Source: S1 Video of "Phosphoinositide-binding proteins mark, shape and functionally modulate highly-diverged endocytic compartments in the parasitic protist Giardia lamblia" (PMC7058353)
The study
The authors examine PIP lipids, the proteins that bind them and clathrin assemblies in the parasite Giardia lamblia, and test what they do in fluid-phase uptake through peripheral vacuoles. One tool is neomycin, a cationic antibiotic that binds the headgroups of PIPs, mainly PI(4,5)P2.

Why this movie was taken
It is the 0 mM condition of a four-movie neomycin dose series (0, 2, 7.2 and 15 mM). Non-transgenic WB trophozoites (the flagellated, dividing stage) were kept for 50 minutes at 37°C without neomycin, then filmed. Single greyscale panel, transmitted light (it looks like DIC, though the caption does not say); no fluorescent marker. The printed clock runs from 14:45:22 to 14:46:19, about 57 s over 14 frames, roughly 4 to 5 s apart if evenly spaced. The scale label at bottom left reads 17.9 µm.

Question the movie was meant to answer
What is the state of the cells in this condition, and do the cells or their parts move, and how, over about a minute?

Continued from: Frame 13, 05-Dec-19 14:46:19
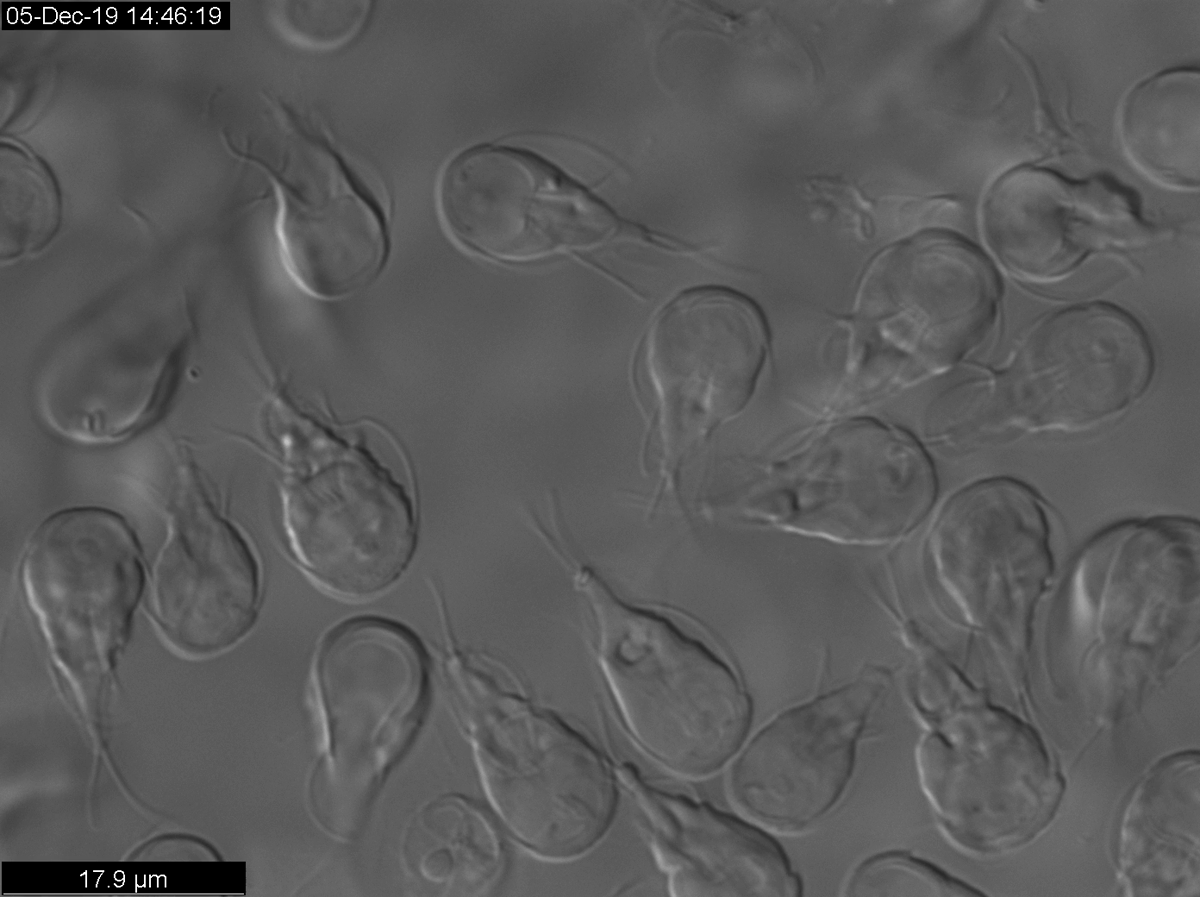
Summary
Giardia trophozoites can hold a surface with the ventral disc, a microtubule-based suction plate, or swim with four pairs of flagella. In this untreated population both states coexist. From 14:45:22 to 14:46:19 most bodies stay within about 0.2 µm of their place while their free flagella take new positions between frames, so motor activity continues without displacing the cell; disc suction is the probable anchor. Blurred swimmers cross above, most within about 5 s and one pausing over an attached cell for at least 9 s, and none is seen to settle.

A few cells behave differently. Above and right of centre, one bends its tail aside and has it back in line by 14:45:36, its front fixed, consistent with caudal flexion. The flat cell right of centre slides about 1 µm early, holds, begins to turn by 14:45:55, pivots mostly by 14:46:05, advances about 3 µm by 14:46:10, then stops against a neighbour. This suggests a weak, adjustable hold, probably driven by its flagella. Cells at the right and lower-left edges tilt or shift back and forth, and the tilted left-hand cell rolls or tilts further at 14:46:19.

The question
The movie answers the question partly. State: most trophozoites look intact, teardrop-shaped and attached after 50 minutes without neomycin, shown in every frame; flagellar movement shows that many are alive. Movement: flagella reposition throughout (the knobbly cell, 14:45:41 to 14:45:55; the trailing pair of the elongated cell below centre, 14:45:31 to 14:45:50), tails occasionally flex (14:45:26 to 14:45:36), one cell pivots and skims (14:45:55 to 14:46:19), and swimmers come and go.

Beat frequency, waveform and swimming speed cannot be recovered at 4 to 5 s sampling. Disc suction is inferred, and peripheral vacuoles and PIPs are not visible. Any neomycin effect requires the other doses.

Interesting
1. The skimming cell turned roughly 65° in about 25 s and advanced before stopping beside a neighbour. Cells may adjust disc grip to reposition without detaching. The movement is certain, the mechanism a guess (low to moderate confidence). Test: fast interference reflection or TIRF imaging of the disc-glass gap, with flagellar motility mutants.

2. Trailing flagella behave unequally between anchored cells: the lower-left cell's pair keeps nearly the same curve for the whole minute, while the pair of the elongated cell below centre swings from side to side with its body fixed. Caudal flagella may switch between quiet and active states during attachment. The difference is clear, but whether the quiet pair is truly still is not, because sparse sampling could hide a beat (low to moderate confidence). Test: filming at several hundred frames per second with flagellar pairs identified.

3. Knobbly cells persist among smooth ones, and one plainly moves its flagella; a small round cell keeps vesicle-like contents. These could reflect stress, normal variation or, for the round cell, early encystation. Low confidence. Test: a viability dye, cyst-wall protein staining, and longer filming of individual cells.

